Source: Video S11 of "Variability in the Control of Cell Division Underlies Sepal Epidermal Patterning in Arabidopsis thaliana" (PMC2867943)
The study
The authors image living sepals, the outermost green floral organs of Arabidopsis thaliana, follow individual cells of the outer epidermis and their divisions, and compare them with a computational model. They ask how cells of very different sizes arise, and test plants with altered cell cycle inhibitor activity.

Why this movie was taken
It is one of three movies of pATML1::KRP1 plants, in which the cell cycle inhibitor KRP1 is moderately overexpressed in the epidermis. One developing sepal primordium is shown in a single panel of 3D renderings of confocal stacks. Epidermal nuclei (pATML1::H2B-mYFP) are gold; cell walls stained with propidium iodide are green. Coloured dots were added by hand: a tracked cell and all its progeny carry the same colour. Nuclear size serves as a guide to DNA content. Images were taken every 6 h for 84 h according to the caption; the file has 14 frames, so the exact time of the last is uncertain. No clock or scale bar is visible.

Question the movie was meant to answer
When KRP1 is overexpressed, which tracked epidermal cells divide, when and how often, and how do cell and nuclear size change?

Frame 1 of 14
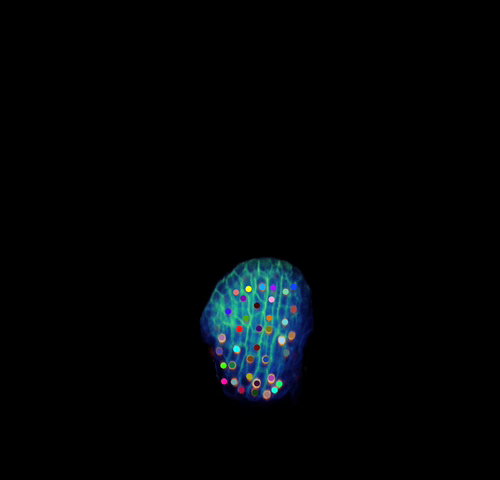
The outer epidermis of this young sepal is a single sheet in which every cell can either divide or stop dividing and endoreduplicate, copying its DNA without mitosis. In wild-type sepals, cells that make this switch early keep expanding and become giant cells, while those that continue dividing yield many small ones. KRP1 inhibits cyclin-dependent kinases; moderate excess in other Arabidopsis tissues can block mitosis while still permitting DNA replication. Here the ATML1 promoter supplies extra KRP1 throughout the epidermis, so the experiment tests whether more cells leave division early and enlarge instead.

At the start the primordium is a short, rounded dome. Propidium iodide outlines walls running base to tip, so many central cells already lie in elongated files, consistent with growth mainly along the long axis, whereas cells at the tip and margin look smaller and more compact. Roughly three dozen cells carry a single dot each, the founders of the lineages to follow. H2B-mYFP shows as rims around dots mainly in the basal half; the dots hide much of each nucleus, and uneven signal or depth may contribute, so I would not yet infer DNA content. One frame cannot reveal who is cycling; any division should appear as two dots of one lineage.

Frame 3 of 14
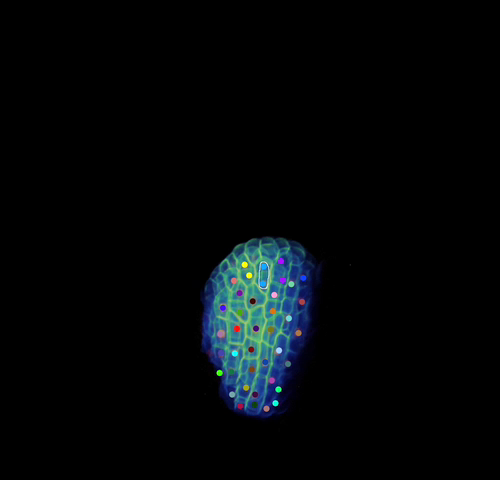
Cells just below the tip still complete mitosis despite the extra KRP1, but few do: over about 12 h, three of roughly three dozen tracked founders divide. Two neighbours of the central subapical cell divide in the first 6 h, and that cell follows in the next. Each leaves two daughters stacked base to tip, implying a new wall across the growth axis.

The other visible founders keep single dots while the primordium lengthens and neighbouring lineages spread apart, so growth is outpacing division and average cell size is probably rising. KRP1 may be delaying or blocking their entry into mitosis, though 12 h may be less than one cell cycle, so none can yet be called endoreduplicating. The three dividers may already have been in G2 or contained less effective KRP1.

Clearer cross-walls now show that my "elongated files" include many short, blocky cells. Weaker H2B-mYFP rims cannot establish a change in DNA content.

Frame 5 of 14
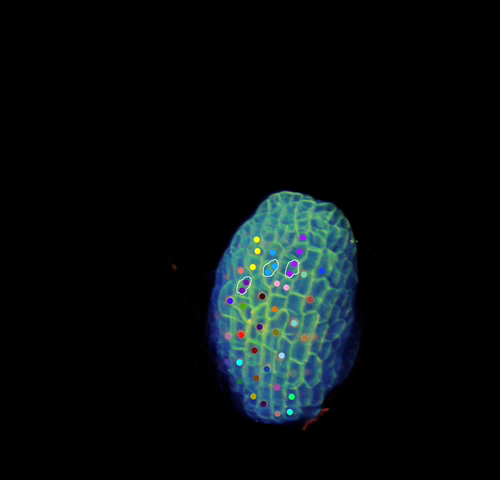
The same subapical group keeps cycling while the tracked cells nearer the base still have not divided. No new division appears in the first 6 h, then six occur in the next 6 h. Both daughters of one early divider split again, as does one daughter in each of the other two lineages, and two neighbours divide for the first time. A second round this soon suggests a cycle of roughly 12–24 h in cells still escaping KRP1. It weakens my idea that the first dividers were merely finishing a G2 begun earlier. Lower effective KRP1 or a subapical signal favouring division could explain the grouping.

One new pair lies nearly side by side, so not every division adds cells along the long axis.

The sepal grows mainly in length: tracked cells move apart by roughly a quarter along the base-to-tip axis over these 12 h, but only 2–3% across it. Undivided mid-sepal cells therefore probably lengthen more than they widen, although the changed viewing angle, which also brings many small tip cells into view, may exaggerate length. H2B-mYFP haloes around several of their dots fit endoreduplication, but do not prove it.

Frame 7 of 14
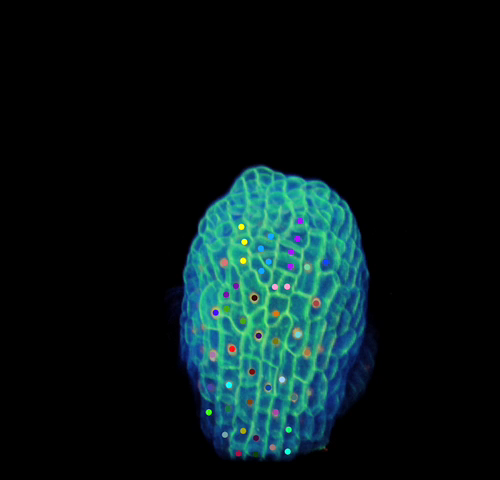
Division is slowing rather than spreading: two tracked cells divide in the first 6 h, and none visibly does in the next 6 h. The remaining undivided daughter of the central subapical lineage splits, giving four cells, so its sister had reached mitosis about one frame earlier. Even sisters therefore differ in cycle timing. Just basal to this group, a founder divides for the first time at about 30 h, so an early lack of division did not mean permanent exit.

Most other founders keep one dot. Their cells look larger, but the step to about 30 h spreads tracked cells by about a fifth to a quarter both across and along the sepal, far more than any earlier step, so a change of magnification or a longer gap probably contributes. Several mid-sepal nuclei extend beyond their dots as H2B-mYFP haloes, whereas nuclei in the repeatedly dividing lineages stay largely hidden. This contrast within one frame is independent of scale and strengthens the case for endoreduplication under KRP1, probably through blocked mitosis with DNA replication continuing. The haloes weaken late while wall staining strengthens, so they cannot show continued DNA increase here.

Four marked basal founders, out of view at 24 h, return still single, so they have not divided.

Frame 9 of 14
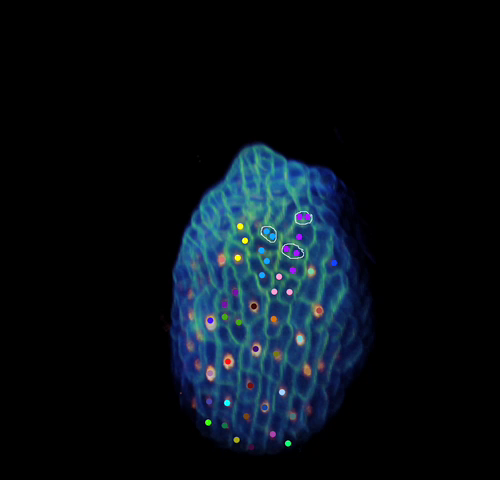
Division resumes in the subapical group, so the slowing I described was a pause between partly matched cycles. One daughter of the side-by-side pair divides in the first 6 h. In the next 6 h, two of four cells in one early lineage and one of four in the central lineage divide. These mitoses come about 18–24 h after each cell's own birth, so these cells still reach mitosis despite KRP1, while their sisters lag or have stopped.

The new pairs in the two early lineages lie side by side or obliquely. For the more basal of the side-by-side pairs, earlier transverse divisions had left short, wide cells, so the wall probably crosses the shorter dimension. The apical pair could have arisen the same way, or from the symmetric division of a guard mother cell; its walls are not yet clear enough to choose.

Mid-sepal founders remain undivided, and several nuclei now extend well beyond their dots, some elongated. Dimmer wall staining makes H2B-mYFP easier to see, but the larger outlines add support for endoreduplication. The repeatedly dividing cells show little or no such halo.

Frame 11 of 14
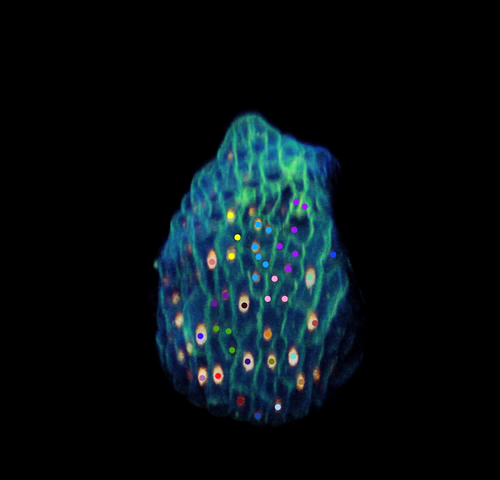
Division has nearly stopped again: two tracked cells divide in the first 6 h and none visibly in the next 6 h. A second cell of the four-cell central subapical set splits obliquely, following its cousin by about one frame, so this round is staggered. Further toward the base, one daughter of a two-cell lineage divides, its new pair lying mostly base to tip, while its sister stays single. KRP1 therefore still permits occasional mitoses outside the main subapical group.

Undivided mid-sepal founders have nuclei with about twice the apparent area of those in repeatedly dividing lineages, both at about 54 h and at about 60 h. In sepals nuclear area rises with ploidy, and endoreduplicated nuclei are elongated (PMC5333958), so this contrast makes endoreduplication likely. The sudden swelling of H2B-mYFP haloes at about 54 h is weaker evidence: it affects nearly all visible nuclei at once, dividing lineages included, so a change in imaging or display probably accounts for much of it. The general stretching of nuclei at about 60 h may likewise owe something to the view.

Some repeatedly dividing cells therefore show a halo too, while the newest daughters show little or none. They may be in G2 or starting endoreduplication. Several basal cells have turned out of view, so their fate is untested here.

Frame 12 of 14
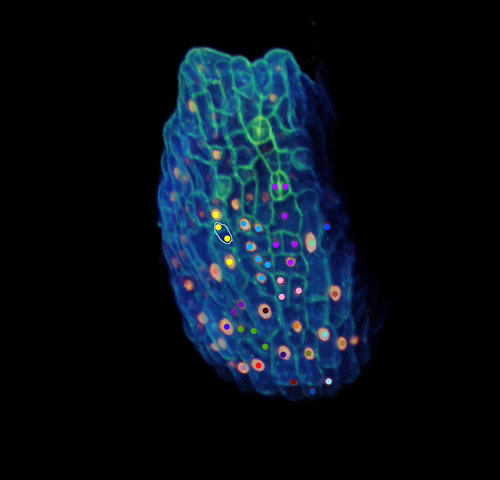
Near the tip, some epidermal cells have differentiated as stomata despite extra KRP1. The side-by-side pair in the apical early lineage sits inside an oval outline with a bright midline wall, as guard cells do, and a larger, rounder pair lies closer to the tip. That tracked division at about 48 h was therefore probably the symmetric division of a guard mother cell.

Only one new tracked division appears, at about 66 h: the middle cell of a three-cell subapical lineage splits, and its hand-outlined daughters lie obliquely base to tip. It had waited about 42 h since the lineage last divided. Its undivided relatives show clear H2B-mYFP haloes, so they may be in G2 or endoreduplicating.

Mid-sepal founders remain single, and their nuclei still have about twice the apparent area of those in the repeatedly dividing lineages. Many look rounder in this changed view. The tip's apparent lengthening is likewise partly tilt, since tracked cells lower down draw closer together along the axis over the same step.

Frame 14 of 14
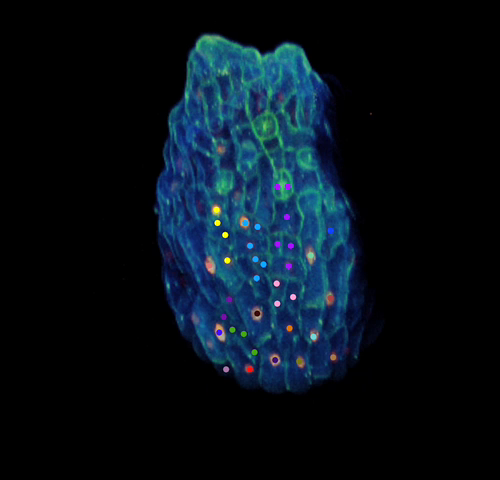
The epidermis ends the movie with both division and expansion close to rest. No tracked lineage gains a cell over these last 12 h, and distances between tracked cells imply only about 5% more area, compared with roughly 7–26% in most 6 h steps up to about 54 h. Six founders account for all the visible progeny, two with six cells each, one with four, two with three and one with two, while the other founders still in view remain single. The tall cell beside the subapical group, broad and undivided with one elongated nucleus, shows the contrast with its small, repeatedly divided neighbours.

The outcome fits KRP1 raising the barrier to mitosis while many cells enlarged and probably endoreduplicated; without a wild-type sepal here, the size of that effect is untested.

H2B-mYFP fades in almost every nucleus, so the smaller haloes are better explained by weaker signal than by DNA loss. The pause could reflect maturation, but the joint arrest of growth and division, with blurred, patchy walls, also leaves open some late stress. The stomatal pair persists undivided, as expected for guard cells. Three basal cells leave view, their fate unknown.

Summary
In this sepal epidermis, cells either divide or keep growing without dividing, and extra KRP1, a cyclin-dependent kinase inhibitor, raises the barrier to mitosis. Of 38 tracked founders, six visibly divided, making 18 divisions and 24 cells. Five of the six lay in or beside a subapical group. Overall there were three divisions by 12 h, six at about 24 h, two by 30 h, four at 42–48 h, two at 54 h and one at about 66 h. Sisters often divided at different times, and no tracked division appeared in the last 12 h, to about 78 h by frame count, when expansion had also nearly stopped.

Most mid-sepal founders stayed undivided while the organ grew, and by 54–66 h their nuclei had about twice the apparent area of those in repeatedly dividing lineages, probably because DNA replication continued without mitosis. Late H2B-mYFP fading masks any further change. One guard-cell pair formed at about 48 h and was recognisable by 66 h, so differentiation also proceeded under KRP1.

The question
The movie answers this partly. It shows clearly which visible founders divided, when and how often, to within 6 h by frame count: two reached six cells, one four, two three and one two, while thirteen remained single in frame 14. Frames 5, 9 and 10 show most of the divisions after the first. Nuclear size is best compared between cells within one frame, as in frames 10–12, because H2B-mYFP brightness changes abruptly between frames. Cell enlargement is visible between frames 1 and 14 but not calibrated: tilt varies, and tracked cells spread by about a fifth to a quarter in both directions between frames 5 and 6, suggesting a change of magnification or a missing time point. A missing point would make later times about 6 h too early and would fit the caption's 84 h. Dots hide nuclei and several basal cells leave view. A wild-type movie from the same study still outlines more than a dozen divisions in its last frame, at 72 h, which supports reduced division here, although stages are not matched. Without a DNA measurement, endoreduplication remains inferred.

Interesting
1. Mitosis clusters below the tip under an epidermis-wide promoter. Sepals with normal, raised or lowered activity of another inhibitor, LGO, divide first in the distal half and then progressively toward the base (PMC10680605), so KRP1 may leave the early part of a normal gradient in place. A companion KRP1 movie also shows most divisions distally, making chance less likely. Lower effective KRP1 there remains possible. Fluorescently tagged KRP1, tracked in several sepals with wild-type controls, would help separate these.

2. Long-undivided cells can still divide: one founder waited until about 30 h, and a subapical cell about 42 h after its previous division. KRP1 may lengthen G1 or G2 rather than always force permanent exit. The delays are clear; the phase is a guess. Cell cycle phase reporters and calibrated H2B-mYFP in the same cells would test this.

3. Stomatal differentiation tolerates KRP1. In another KRP1 movie of this study the only two tracked divisions both formed guard cells. The final guard mother cell division itself needs cyclin-dependent kinase activity (PMC4036514), so enough probably escapes inhibition. I am fairly confident of the guard-cell pair, less of the other rounded distal cells. MUTE and FAMA reporters could confirm identities; comparing stomatal timing and density with wild type would test whether the lineage resists KRP1.

